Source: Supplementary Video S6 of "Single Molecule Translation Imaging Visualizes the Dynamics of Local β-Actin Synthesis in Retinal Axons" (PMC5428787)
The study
The authors image protein synthesis in growth cones of cultured Xenopus laevis retinal ganglion cell axons, and test how the guidance cue Netrin-1 affects it.

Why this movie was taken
It is the control, given culture medium instead of Netrin-1. The neuron expresses Venus fused to β-actin with β-actin's untranslated regions. Existing fluorescence was bleached first; each newly made Venus should then give a brief flash before bleaching. Left tile: Venus fluorescence before recording (green). Middle: raw recording (grey) with the growth cone outline, drawn from the earlier image. Right: localized flashes (magenta), plotted cumulatively, so dots stay. Bottom: histogram of detected flashes over time. Dots also appear outside the outline, which is fixed while the cell may move. Exposure 200 ms; the clock runs 00:00 to 02:09 (min:s). The protocol records about 60 s of baseline before a drop is added, but the moment of addition is not marked. Scale bar length is not stated for the movie (5 µm in the paper's figures).

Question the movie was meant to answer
Where and when do flashes appear in a growth cone given only medium, and does their rate change over time?

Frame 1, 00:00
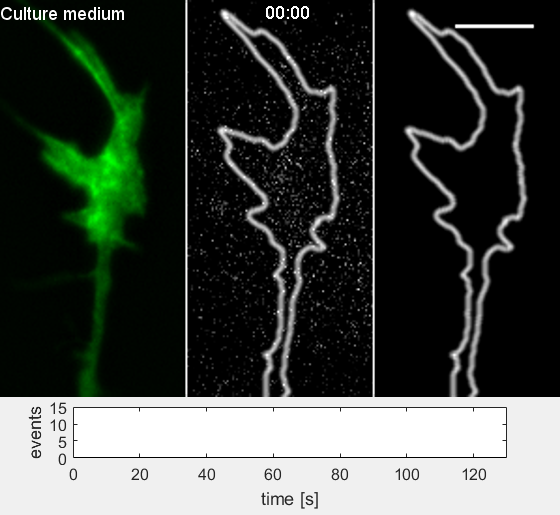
A retinal ganglion cell growth cone sits at the end of its thin axon shaft, spreading into a broad body with two main forward extensions and several fine filopodia. It advances and steers by assembling actin at its edges. Much of that actin arrives from the soma or is recycled, but work in Xenopus retinal axons shows that growth cones also carry β-actin mRNA, delivered and regulated through its untranslated regions, along with ribosomes to translate it locally.

The Venus-β-actin reporter carries those regions. Before bleaching, its protein filled the body most strongly, where the cell is probably thickest, and extended into the shaft and protrusions, so this image shows stored protein rather than sites of synthesis. With that pool bleached, a newly made Venus should flash once its chromophore matures, so each flash lags translation and marks where the protein is by then. Without Netrin-1, the cell should reveal its basal synthesis and any response to adding medium.

At time zero, the old pool is largely dark: only faint speckle remains, slightly denser within the growth cone body, probably from residual fluorescence or autofluorescence above camera noise. No flash has been localized and the histogram is empty, so the basal rate is still unknown.

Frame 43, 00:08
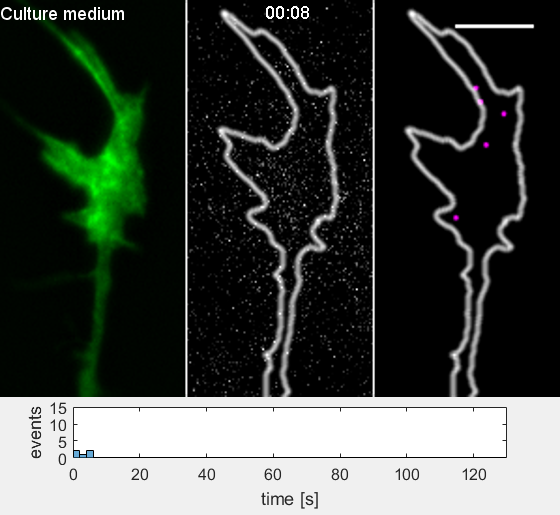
The unstimulated growth cone already produces isolated Venus flashes, as expected if it makes some β-actin without Netrin-1. Five were localized in the first 6 s or so, then none up to 00:08. They are scattered: two along the inner margin of the longer forward extension, one near the fork, one in the distal body and one at a small protrusion near the base; none is in the shaft. Five are too few to call a hotspot.

The flash near the fork shows the expected single-molecule behaviour: a compact spot stands out at 00:04 and is gone by 00:05, probably as one Venus bleaches. To stay sharp through a 200 ms exposure, the molecule was probably held, perhaps in an actin filament or near a ribosome, since freely diffusing protein would blur.

Because Venus typically takes minutes to mature, these proteins were probably translated before recording began. Old Venus returning from a dark state could also flash. The diffuse speckle in the body is unchanged.

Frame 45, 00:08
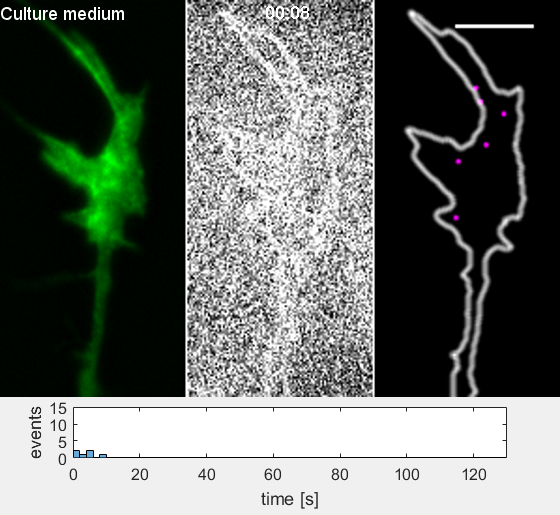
The growth cone adds only one localized flash, the sixth, in the body just behind the fork, at the base of the shorter forward extension. Isolated flashes at scattered sites still fit sparse, basal β-actin production, and the shaft still has none. This flash is less secure than the one near the fork at 00:04, because no distinct spot can be picked out at its site in the raw recording.

The sudden brightening of the raw recording is not a burst of synthesis. It arises within 0.4 s and covers bare substrate almost as strongly as the cell, whereas newly matured Venus would be confined to the neuron. The Netrin-1 and puromycin recordings from this study flare in the same way at about 00:08–00:10, so the cause is probably something done to the culture, such as adding the drop or interrupting the illumination, and not an event in this neuron. The protocol places the drop about 60 s into the baseline, but this clip may not start with the baseline, so an early addition stays open.

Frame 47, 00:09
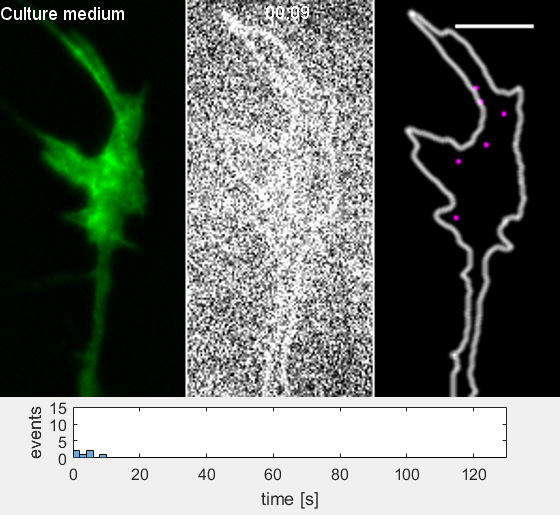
The growth cone adds no localized flash over this second: the count stays at six and the shaft still has none. Such a gap is expected if Venus-β-actin molecules mature independently and rarely. Six in about 9 s averages roughly one every 1.5 s, so a second without one says nothing about translation slowing.

The raised raw signal persists almost unchanged into 00:09, over the cell and bare substrate alike, so it lasts longer than one 200 ms exposure. That still argues against a burst of newly matured Venus, which should be confined to the neuron, and favours extra light or extra fluorescence across the whole field. While it lasts, a dim single molecule would be harder to see by eye, and perhaps harder to detect, so some flashes could be missed.

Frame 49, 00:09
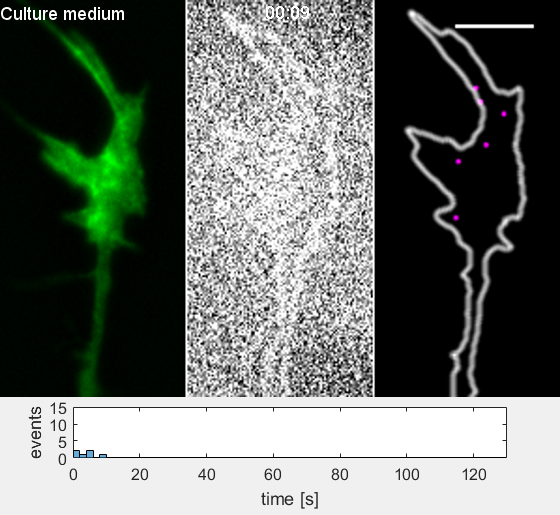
The growth cone adds no new Venus-β-actin flash. The localized count stays at six, none in the shaft, and no compact spot stands out from the noise in the raw recording. The clock still reads 00:09, so this interval is well under a second. At roughly one flash every 1.5 s, an empty interval this short is expected by chance and shows no change in β-actin production.

The raised raw signal persists over the whole field: bare substrate, including the gap between the two forward extensions, is only slightly dimmer than the body, with a shallow fall toward the base. Newly matured Venus could not fill that cell-free gap, so the haze is not synthesis. All regions brighten a little together, which fits light or fluorescence added across the bath better than one particle drifting over the cell.

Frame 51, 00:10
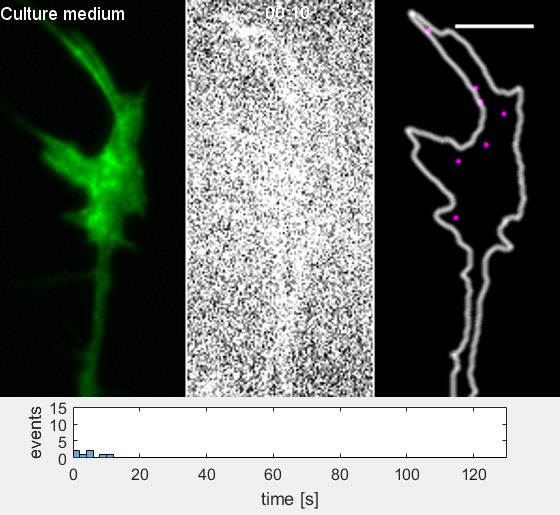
The growth cone shows a seventh Venus-β-actin flash, its most distal yet, on the inner margin of the longer forward extension just behind its tip. The histogram gains one event at 10 s, so the average stays near one flash per 1.5 s, with no sign of a change in rate.

Actin filaments typically grow at the leading tips, so a newly made molecule could have been captured there after diffusing from elsewhere; local translation is also possible, and maturation lag prevents a choice. Three of seven flashes now lie along this margin, which is suggestive but too few to call enrichment. No spot at the site rises above the raised background, so this flash is insecure and could be a noise detection.

That background is at its highest here, with cell and bare substrate brightening together and in similar proportion. Such a uniform rise fits a change across the whole field, not synthesis and not a particle moving toward the shaft.

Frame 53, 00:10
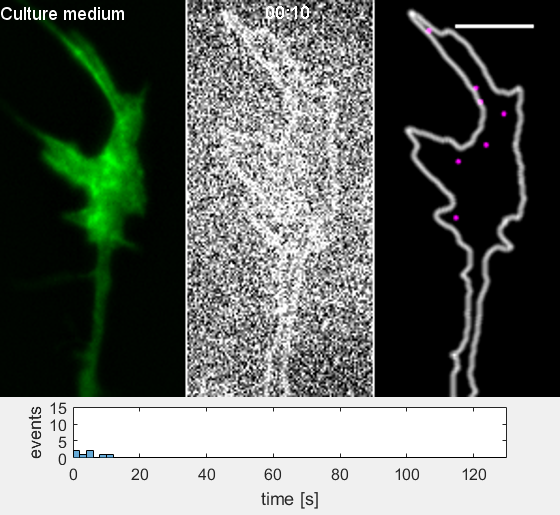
The growth cone adds no Venus-β-actin flash in this interval of under a second: the count stays at seven, which an average of about one flash per 1.5 s easily allows. A small bright patch appears in the upper shaft in the raw recording, but it was not localized and lies between closely spaced outline lines, so it is not evidence of new β-actin in the axon.

What changes is the raised background, which begins to fall everywhere at once, by about a quarter over bare substrate and less over the growth cone body. It remains many times its level before 00:08. The body therefore stands out a little more, probably through unbleached Venus or autofluorescence. A rise and fall across the whole field, without a run of localized flashes, fits a disturbance of the bath or the light and not synthesis. Single molecules are still hard to detect, so counts now are less reliable than before the flare.

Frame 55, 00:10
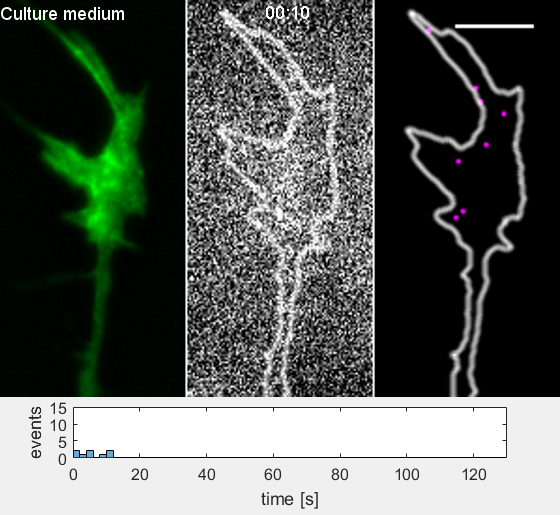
The growth cone shows an eighth Venus-β-actin flash, just inside the body beside the small protrusion near its base, and this one is well supported: a compact bright spot stands out at almost the same site in the raw recording, inside the outline rather than on it. As near the fork at 00:04, a sharp spot within one exposure suggests a molecule that was held, perhaps in actin filaments, though its disappearance has not yet been seen.

It lies about an eighth of the scale bar from a flash in the first 6 s. Repeated local production could give such a pair, but so could chance, local capture of actin made elsewhere, or one Venus returning from a dark state after being carried inward.

Eight flashes in roughly 11 s leave the average rate essentially unchanged, and the shaft still has none. The background has fallen to about half its peak but is still far above its starting level, so detection is only beginning to recover.

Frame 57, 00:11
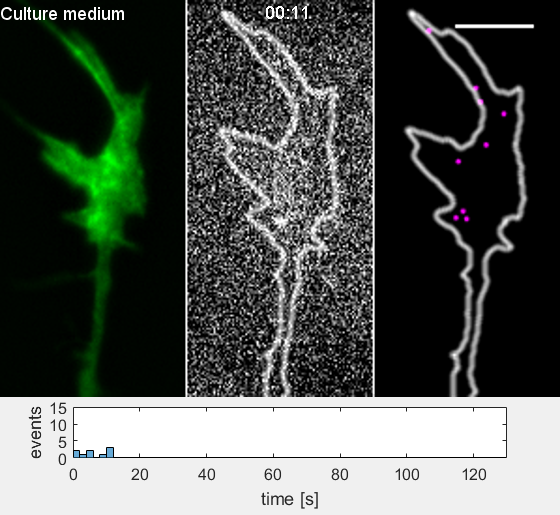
The growth cone shows a ninth Venus-β-actin flash beside the eighth, near the small protrusion at its base, again backed by a compact, slightly widened spot in the raw recording. The eighth spot is no longer distinct at its own site, as expected if that Venus bleached, but the new one lies only about a tenth of the scale bar away, toward the shaft, within about a second. One molecule that moved and was counted twice is therefore possible. If the bar is 5 µm, a 0.5 µm step is probably too fast for actin retrograde flow and would mean a loosely held molecule, weakening my suggestion that it was anchored.

Three of nine flashes now cluster here. Local synthesis could explain that, but stored Venus was also bright at this site before bleaching, so thicker cytoplasm or recovered old molecules could too. Three counts in the 10–12 s bin do not establish a rate increase. The background has fallen to roughly a third of its peak, so the body's diffuse signal is easier to see.

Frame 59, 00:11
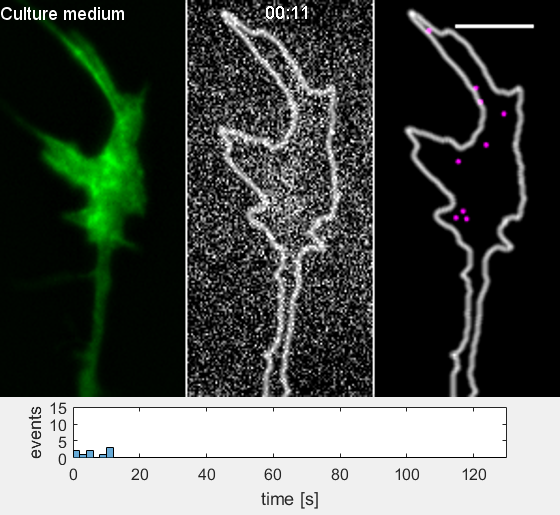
The Venus-β-actin molecule behind the ninth flash goes dark: the compact spot beside the small basal protrusion is gone within the same clock second, and no comparable spot appears nearby. Faint diffuse signal persists in the growth cone body, so the loss is local to that molecule and not a drop in illumination. Abrupt disappearance is what bleaching of one Venus should look like. A loosely held molecule could also have been released and blurred by diffusion, left focus, or entered a reversible dark state. Only its fluorescence is known to be lost; the β-actin itself may still be there.

This brief lifetime supports a single-molecule flash over a lasting bright aggregate, but does not settle whether the eighth and ninth flashes were one molecule counted twice. The count stays at nine, with none in the shaft, and so short a gap says nothing about synthesis slowing.

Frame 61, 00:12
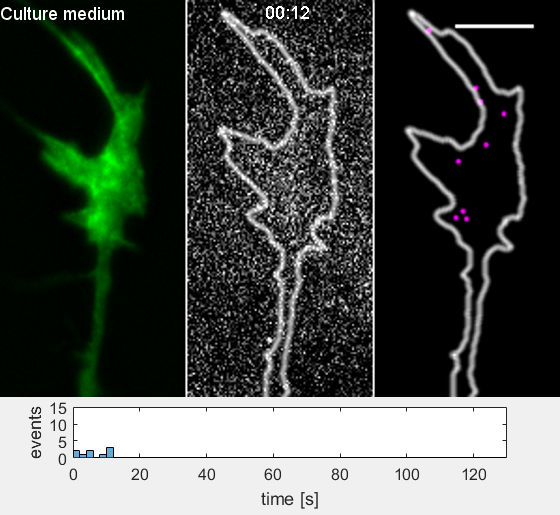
The growth cone adds no Venus-β-actin flash as the clock reaches 00:12. The count stays at nine, and at the average rate of about one flash every 1.3 s, a gap this short says nothing about β-actin production.

The site of the eighth and ninth flashes beside the small basal protrusion stays dark, with no compact spot in the raw recording. That fits a bleached Venus and gives no sign of a quick return from a dark state, though a longer dark period or a molecule released and blurred by diffusion remains possible. The body keeps its faint, diffuse signal, so residual Venus or autofluorescence is still the likely source.

A small bright spot appears beside the lower shaft in the raw recording. It has not been localized, but it stands clear of the noise just outside the outline, where the image before bleaching faintly shows fine filopodia leaving the axon. It may be a Venus-β-actin molecule at a filopodium base, pending confirmation.

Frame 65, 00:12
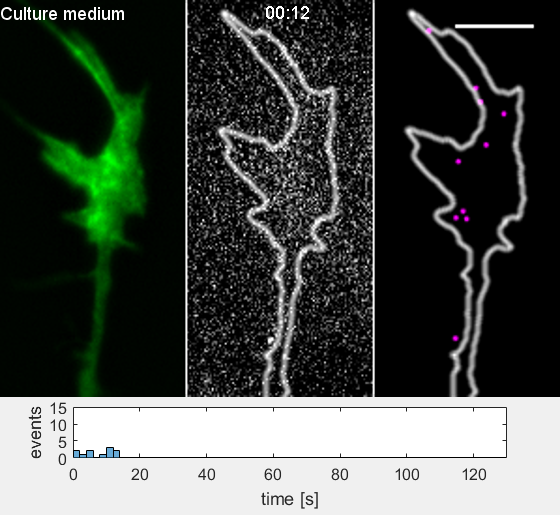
A Venus molecule lights up beside the lower axon shaft, the first flash localized outside the growth cone. A compact spot stays in place over several exposures and remains lit at the end. This immobility suggests a held molecule, perhaps in cortical or filopodial actin.

The site lies just outside the fixed outline, but it is not bare substrate: the image before bleaching faintly shows fine filopodia leaving the shaft at this point, too dim to be enclosed by the outline. A molecule at a filopodium base is therefore the simplest reading, although fluorescent debris cannot be excluded. Even if it is new β-actin, maturation lag leaves room for delivery from elsewhere, so it does not prove translation in the shaft.

The histogram gains two events, yet only one new dot is distinguishable, so this spot was probably counted twice. Eleven events may therefore represent ten or fewer molecules, and the latest bins do not establish faster β-actin production.

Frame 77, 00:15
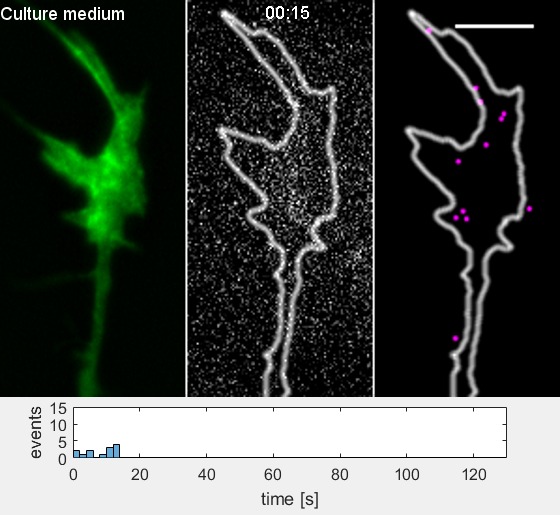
The Venus molecule beside the lower shaft goes dark by 00:13, after being lit for a little over a second. That favours bleaching of a single held molecule at the filopodium base and makes lasting debris less likely.

The neuron then adds two flashes by 00:13: one just outside the flank of the growth cone near its base, and one in the distal body about a fourteenth of the scale bar from a flash in the first 6 s. If it is real, the flank flash could mark a thin veil or filopodium extended since the outline was drawn. The distal pair could reflect repeated local synthesis, capture at one actin-rich site, a reawakened Venus, or chance. Both are less secure, because no distinct raw spot is visible at either site and the background was raised at the time.

No flash follows through 00:15. Thirteen events, including the probable double count, do not establish a change in β-actin production, and eight of them came within 5 s of the background flare. That background is still several times its starting level, with the body's diffuse signal visible above it.

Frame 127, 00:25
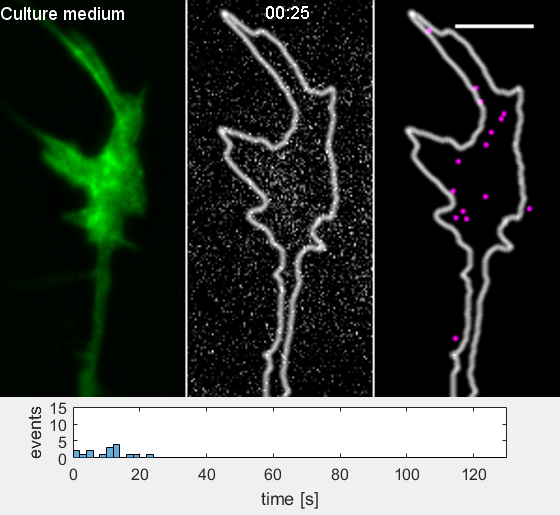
The growth cone now shows Venus-β-actin flashes more slowly: three in about 10 s, against 13 in the first 15 s. All three lie in its body: one in the distal part by 00:16, one at the notch beside the small basal protrusion around 00:18, and one centrally toward the base around 00:22. The last two have clear raw support: a bright patch just inside the outline at 00:18 and a compact spot in the body at 00:22, each gone within a second, as expected if one Venus bleached.

The slowdown is suggestive, but the numbers are small, and the early total includes probable repeats and detections made during the background flare. It need not mean less translation. Stored Venus recovering from a dark state could have supplied some early flashes, and that supply would dwindle under continued illumination. The diffuse body signal also looks fainter by 00:25, consistent with bleaching of leftover Venus, although background light has fallen too. If the drop comes at about 60 s as the protocol says, this is baseline drift; if the flare marked the drop, it follows the addition.

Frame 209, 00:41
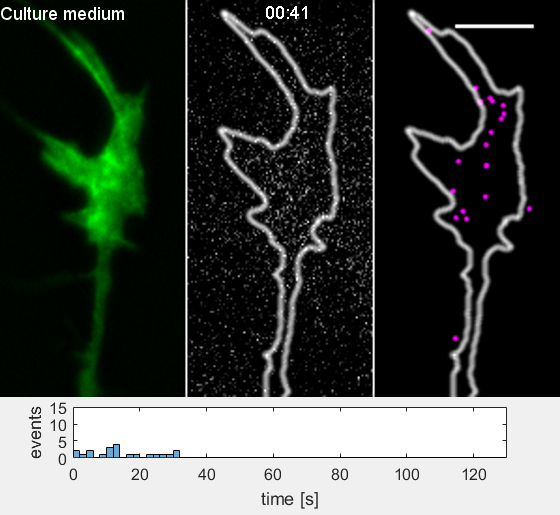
The growth cone shows five more Venus-β-actin events by about 00:31, then falls silent through 00:41, its longest gap so far. One new site is central in the body, backed by a compact raw spot at 00:25 that is gone by 00:26, as if one Venus bleached. The last event before the silence falls on that same site about 5 s later without a distinct spot, so it may be the same molecule returning from a dark state. The other three lie where the longer forward extension leaves the body, joining earlier flashes there and strengthening the hint of distal enrichment. Local synthesis could supply actin to that extension, but so could capture of β-actin made elsewhere; none of the three has a secure raw spot.

At the recent average of one event every 2 s, nearly 11 empty seconds would be unlikely by chance. A dwindling supply of recovering old Venus is one explanation; the body's diffuse signal has also dropped by roughly a third since about 00:25, together with the background. Reduced translation is not established, given maturation lag, and an early drop cannot be excluded as a disturbance.

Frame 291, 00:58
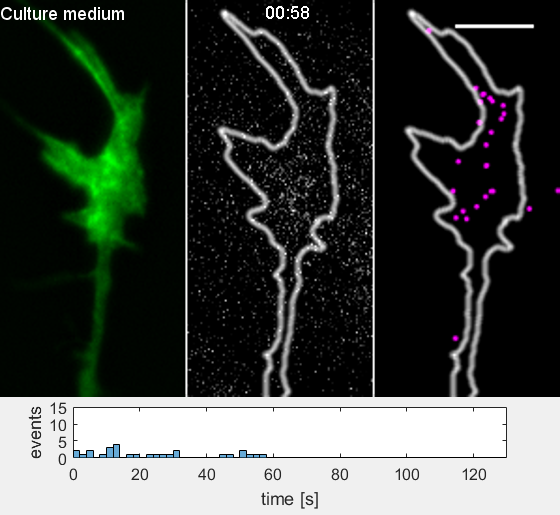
The growth cone resumes producing Venus flashes after about 14 s without any. Seven events from about 00:45 to 00:58 average one every 2 s, close to the rate before the gap. This recovery weakens my idea that a dwindling supply of old Venus caused the silence: rare, irregular maturation fits better.

New sites lie at the root and inner margin of the longer forward extension, and centrally toward the base. Two central sites have strong raw support. One spot holds its place for over a second from 00:49, goes dark, then relights briefly at the same point at 00:51, which looks like one anchored Venus blinking. The other, at 00:54 beside the flash of 00:22, is the brightest spot so far; it lasts under a second and enters the count twice. Dark-state returns and repeat counts are therefore real complications. Stored Venus was abundant here, so thicker cytoplasm could explain these events without a translation hotspot.

One event lies over apparently bare substrate, well beyond the flank; a false detection or debris is likelier than an unseen filopodium. The shaft interior still has none.

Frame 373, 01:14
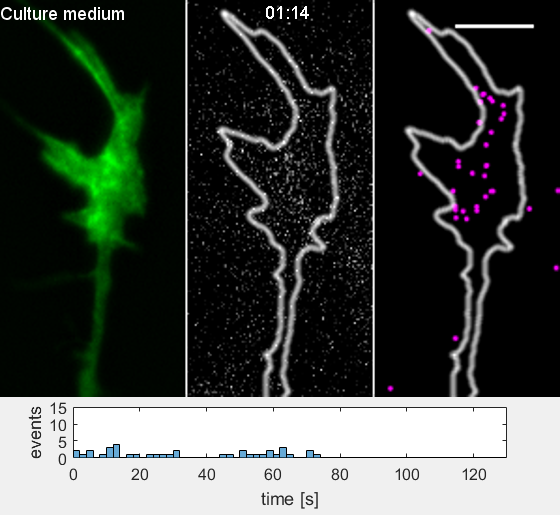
The growth cone keeps lighting up new Venus-β-actin at its basal pace, with no visible response to the medium, if it has now been added as the protocol implies. Ten events appear in about 16 s, but one adds no visible dot and two from just after 01:00 lie over bare substrate far from the cell. The seven at or in the cell average one every 2–2.5 s, close to the baseline. Maturation lag could still delay any change; newly made β-actin has been detected 1–2 min after Netrin-1 (PMC6139529).

The clearest flashes are two compact spots at 01:03, one inside the notch of the small basal protrusion and one in the nearby basal body, each gone within a second, as bleaching would predict. Raw-supported flashes now recur at the notch about a minute apart, so double counting cannot explain them all; local synthesis, capture, or simply abundant stored Venus nearby could. Others fall beside earlier body sites and on the flank of the shorter extension. The shaft interior remains without flashes.

A brief raw patch at 01:11 over bare substrate was not localized, and confirms that fluorescence also arises outside the neuron, probably from drifting material.

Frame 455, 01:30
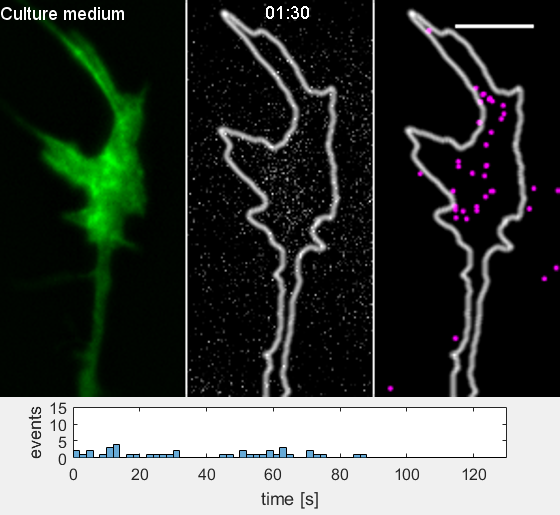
The growth cone shows far fewer Venus-β-actin flashes: three events in about 16 s, two of them in or beside the cell, where the recent pace would give about seven. After an event at 01:15 came roughly 9 s without any, then one at 01:24 and one by 01:28. The first lies over bare substrate near an earlier off-cell dot, yet it too has a compact, bright raw spot, so a sharp flash alone does not prove neuronal Venus.

The flash at 01:24 is one of the sharpest of the recording so far: a round, bright spot at the root of the longer extension, gone within half a second, as expected when one held Venus bleaches. It falls within about a twentieth of the scale bar of flashes seen there nearly a minute earlier, which favours recurrent supply or capture at this root, or a Venus reawakened after a long dark period. The last event sits just outside the flank without raw support, perhaps on a veil extended since the outline was drawn.

The body's faint diffuse signal persists and the 01:24 spot is crisp, so loss of focus is an unlikely cause of the lull. There is no visible rise. A fall in translation is unproven too, because an earlier silence was as long; irregular maturation of few molecules suffices. The shaft interior still has no flashes.

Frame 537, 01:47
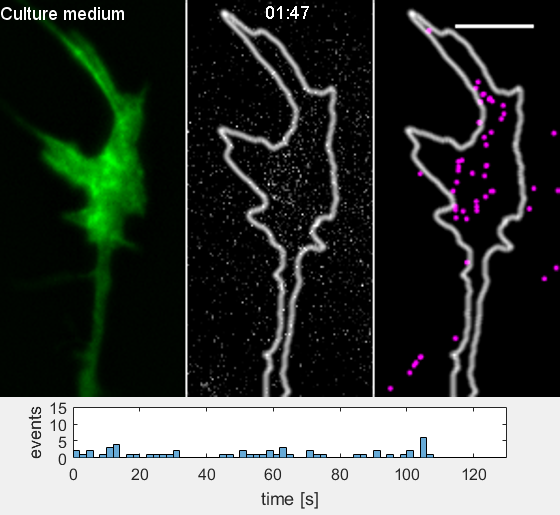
The growth cone resumes lighting up Venus-β-actin after the lull, but the tall peak near 01:45 is not a burst of synthesis. Of 13 new events, seven belong to the cell, about one every 2–2.5 s, matching the earlier pace, so there is still no sign of a rise after medium. Five lie in the body, three of them in a loose row toward the flank below the shorter extension; one is on the longer extension and one on the outline where the shaft begins. Three body flashes have clear compact spots, at 01:38 behind the fork, at 01:45 beside the fork and at 01:47 near the flank. Each is gone within about a second, as single bleaching Venus molecules should be.

Most of the peak comes from an irregular bright clump beside the lower shaft at 01:44–01:45, localized five times in under a second. It shifts outward by about a quarter of the scale bar, swings back, and disappears. The dots start near the tip of a fine filopodium faintly visible before bleaching, so Venus on a waving or extended filopodium is plausible; a jittering particle is the alternative. Either way it is one object counted repeatedly. The off-cell dot beyond the flank is also doubtful.

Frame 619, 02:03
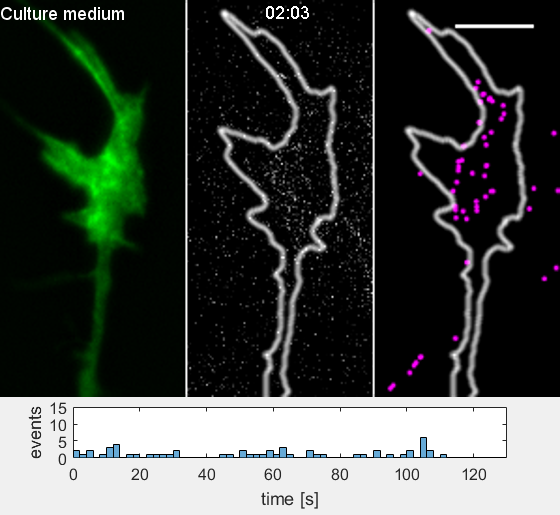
The growth cone falls nearly silent again: only one Venus-β-actin flash lies at the cell in about 16 s, by about 01:51, then none through 02:03. It lies on the outline at the fork between the two extensions and has no clear raw support. Newly made actin captured at that margin could place it there, but one event cannot show this.

The roughly 13 s without flashes nearly matches the silence before 00:45, so irregular maturation of rare molecules could explain it. With lulls recurring since about 01:16, however, a gradual decline through lower synthesis or dwindling recovery of old Venus is also possible. The body's faint signal persists, arguing against focus loss. There is still no rise attributable to medium, although maturation lag limits what this says about current translation.

The other event, just after 01:47, is a diffuse patch well beyond the clump seen beside the lower shaft, further out along the same line and close to an off-cell dot from 01:03. It could be the same object after a jump, or a structure lying along that line, such as a filopodium. The shaft interior remains without flashes.

